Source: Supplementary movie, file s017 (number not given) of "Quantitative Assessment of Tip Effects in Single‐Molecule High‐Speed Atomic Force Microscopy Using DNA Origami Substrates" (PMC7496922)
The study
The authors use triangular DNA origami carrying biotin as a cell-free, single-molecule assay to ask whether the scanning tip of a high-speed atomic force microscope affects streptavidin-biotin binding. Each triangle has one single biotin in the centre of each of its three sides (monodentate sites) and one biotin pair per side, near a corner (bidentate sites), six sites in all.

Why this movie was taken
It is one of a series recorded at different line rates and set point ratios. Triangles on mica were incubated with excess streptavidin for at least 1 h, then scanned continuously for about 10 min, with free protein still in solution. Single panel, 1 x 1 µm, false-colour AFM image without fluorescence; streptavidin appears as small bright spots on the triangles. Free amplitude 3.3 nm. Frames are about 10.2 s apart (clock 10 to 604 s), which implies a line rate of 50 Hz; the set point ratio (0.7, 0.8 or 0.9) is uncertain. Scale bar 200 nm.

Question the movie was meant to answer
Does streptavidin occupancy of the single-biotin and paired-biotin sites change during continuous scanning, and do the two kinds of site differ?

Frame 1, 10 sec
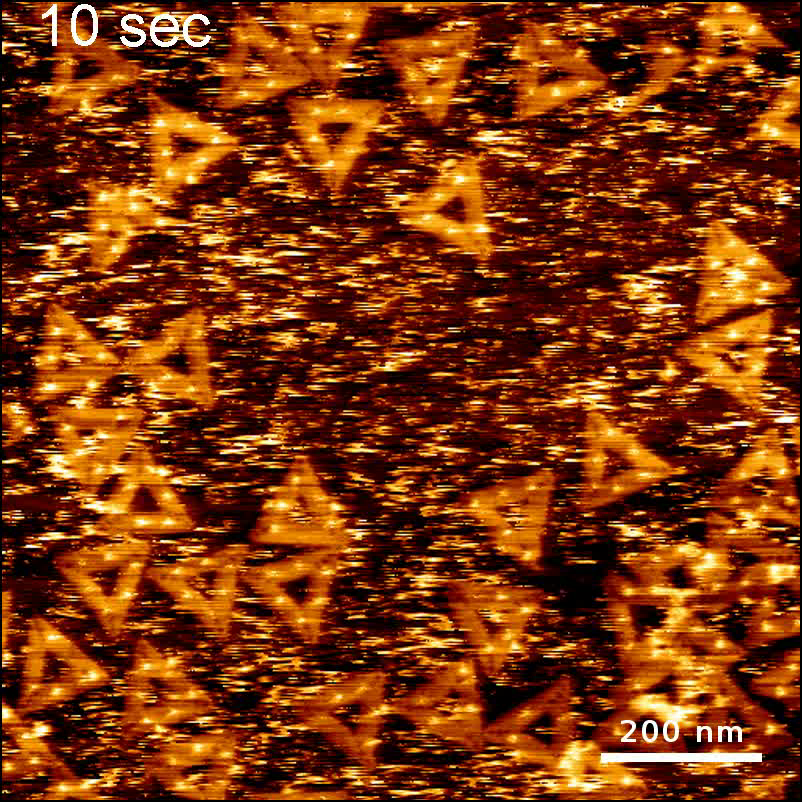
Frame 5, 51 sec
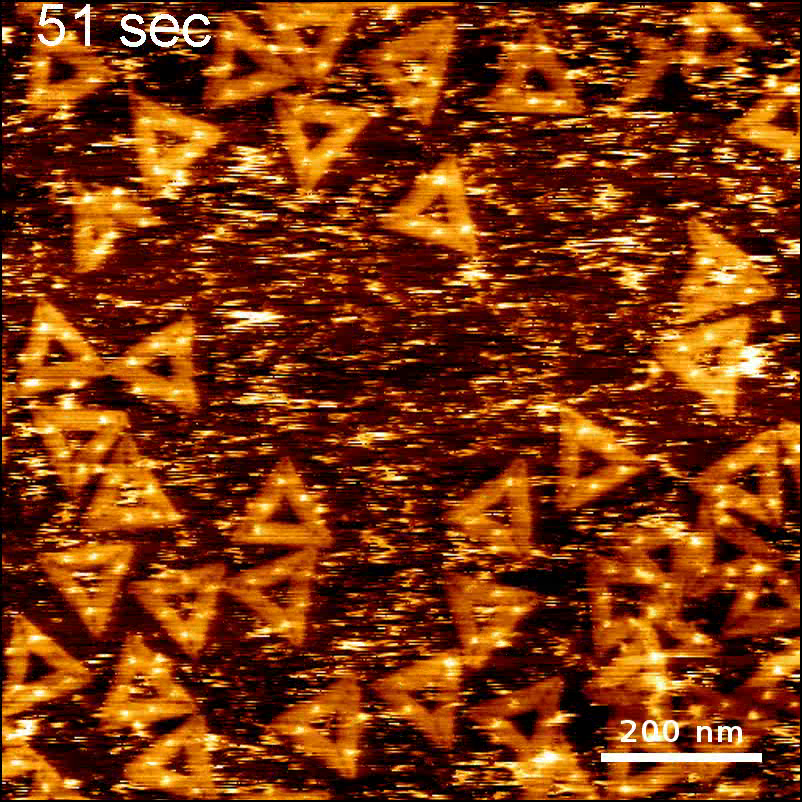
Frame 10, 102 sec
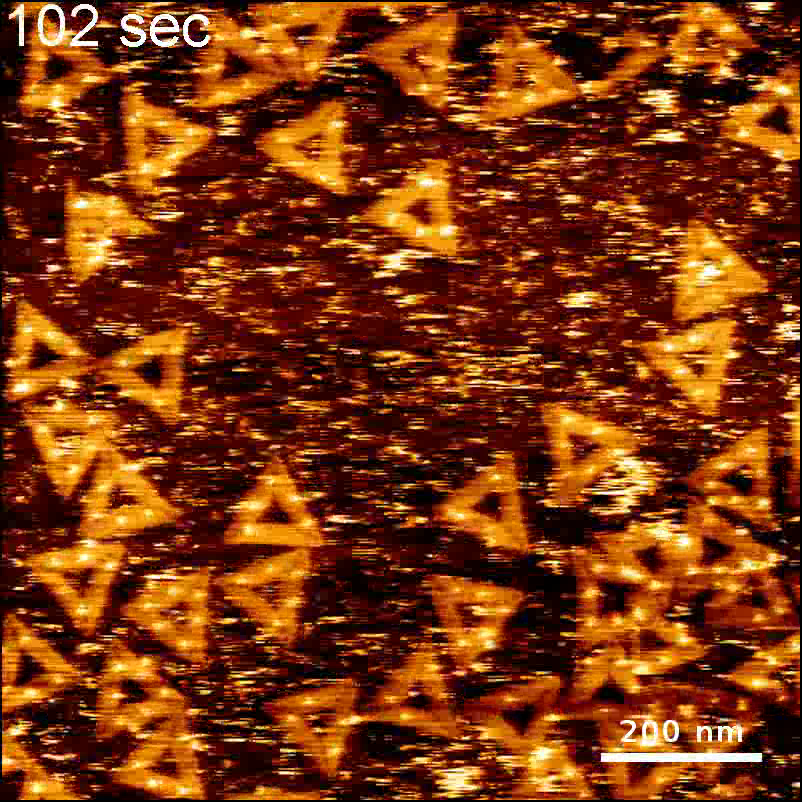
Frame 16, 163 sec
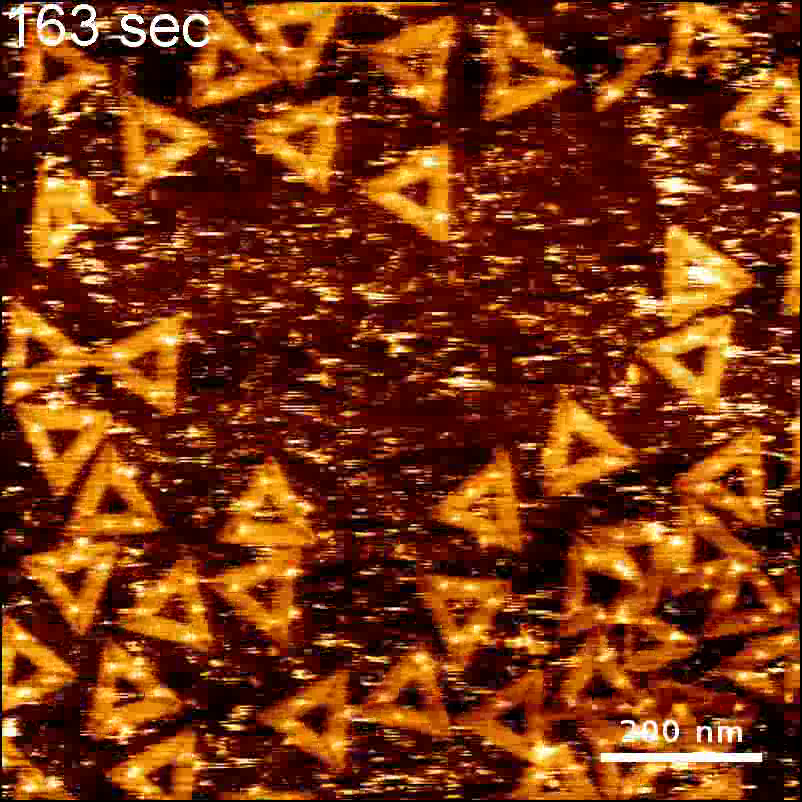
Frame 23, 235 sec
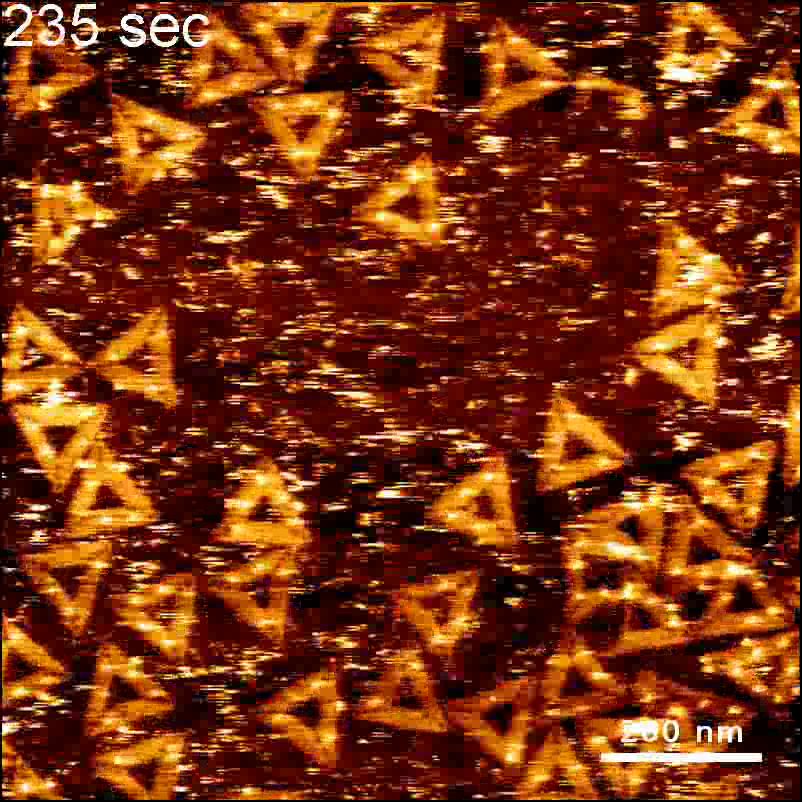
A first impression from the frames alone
Singly bound streptavidin falls quickly, then levels off at about two fifths occupancy, while doubly bound protein stays. The notes count single-biotin sites falling from about 36 to 15-18 of 45, with a time constant near 130 s and little change after about 317 s. Paired sites fall only from about 41 to 36 of 45. The difference between site types is what the study set out to test. The plateau is the unexplained part. It could be a balance of tip-driven loss and refilling, or two kinds of single site: a fragile set that empties and a protected set that never does. Protection could come from landing face, linker position, or protein lying under or beside the DNA. The two models predict different single-site histories: turnover in the first, permanently full and permanently empty sites in the second. Only one clear refill, near 358 s, is noted, so the second model is still open.

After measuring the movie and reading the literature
Landing side sets protein survival under scanning tip
Protein held by one biotin on DNA triangles is knocked away by a fast-scanning tip until a steady level is reached, as the authors reported, and that level was about twofold or more higher on triangles lying on one side than on those lying on the other, in the three fast-scan movies measured.

First, what could not be tested: no movie without free protein was identified, no scoring was blind, and the cause of the difference between landing faces is unknown.

Streptavidin held by one biotin is lost from DNA triangles during fast scanning, while protein held by two mostly stays. On 13 triangles (39 sites of each kind), single-site occupancy fell from 0.75 to 0.30 with a time constant near 150 s, then levelled; paired sites fell from 0.86 to 0.70 and plain DNA stayed near 0.06. The same fall appears in the 60 and 70 Hz movies and not clearly at 30 or 40 Hz. This is the authors' main result, plotted in their Figs 2, 3, 5 and S6.

Why a plateau? A permanently protected set with everything else emptying for good is rejected. Loss balanced by refilling predicts both the level and the time constant. Ten long refills were decoded on 11 triangles against one at control positions, three of them sites that are plain by eye. But missed detections also mimic switching: the 30 Hz movie flickers without net loss, and paired sites switch as often. Uniform turnover is also too simple: 4 of 36 sites never emptied and 14 of 36 stayed empty in the second half, more than expected. A later study found a similar mixture with other linkers (PMC11475364).

The first reader asked for a split by landing face. Both mirror images are present. In all three movies with strong loss, one face kept more single-biotin protein late on: 0.48 against 0.24, 0.23 against 0.02, 0.38 against 0.09, on 35 triangles in total (p 0.0003, shuffling within movies). Both faces started equally full, and plain-DNA occupancy did not differ. A mid-side measurement whose position does not depend on the face call agrees (p 0.0002), and averaged images show the spots. Both slower apparent loss and faster apparent refilling contribute.

Against this: groups are small (3 to 9 triangles), individual values overlap at 50 and 70 Hz, the first set of triangles gave a weaker split (0.38 against 0.25), and plain-DNA mean signal is slightly higher on the better-keeping face (p 0.03), though the difference survives subtraction (p 0.04 and 0.005). There is no effect at 30-40 Hz, where little is lost.

So the plateau is most likely a refilling balance whose level depends partly on which side of the triangle is up. The balance is discussed in the paper; the face dependence was not seen in its text or in the figures opened. Blind hand scoring by face, and a wash-out, would decide both points.

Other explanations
Protected subset plus irreversible loss: AIC worse by about 210-350. A permanent subset of about 7-10% is allowed, but one of the 4 always-full sites (28-2) has material outside the triangle edge. As sole cause: 5%.
Tip-altered linker state (the authors' idea): fits the excess of long-empty sites; not separable here. 20% as a contributor large enough to set the plateau.
Fixed defects (missing or unlabelled strands): fits never-filled sites; cannot explain the fall. Contributor.
Rivals of the face effect: higher background on one face: C1 late occupancy does not differ (p 0.40), but the C1 mean signal is slightly higher on face -1 (3.5 units, p 0.03); after subtraction M still differs (p 0.04 mean signal, p 0.005 thresholded). Wrong site placement from the mirror step: a disc at mid-side, whose placement does not use the face call, gives the same result (p 0.0002). Different initial filling: no (p 0.58). Chance or unblinded selection: 10-20%.
Contrast or compression loss as cause of the fall: 3%.

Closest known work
PMC7496922 (source, opened): same movie, same decay and plateau, rebinding discussed. No site classes, no face.
PMC11475364 (opened, selected passages), nearest: HS-AFM of streptavidin on DNA origami with free protein; sites classed constant-on (8.2% and 4.6% in monodentate designs), constant-off or fluctuating (68-88%); mean monodentate occupancy fell by about 40%; linker accessibility matters. It already has the mixture of turnover and fixed sites. Left as new: dependence of survival under the tip on which face of the triangle is up; no such split in the passages read.
PMC12257290 (opened, selected passages): paired sites used as orientation markers; microenvironment lowers yields; dry imaging, no scanning kinetics.
PMC12643347 (not opened): mirror-image landing of another origami on mica; abstract opening only.
PMC5913233 (not opened): strand incorporation depends on position.

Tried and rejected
Single-handedness assumption, which blurred sites, replaced by the mirror test. Control C2 dropped: false appearances as common as at C1 or more (12 vs 7 vs 14 at M). Origami 12 and 23 left out of the refill count because they also gave 6 of the 7 appearances at C1. Origami 20, 24, 4, 16, 1, 40 dropped for debris, ambiguous rotation or leaving the field. Irreversible-loss models rejected. Not done: blind hand scoring, SR 0.8 and 0.9 movies, 10 and 20 Hz movies, wash-out (no such movie identified). Absolute occupancies away from 50 Hz are below the authors' hand counts, so only within-movie comparisons are used.

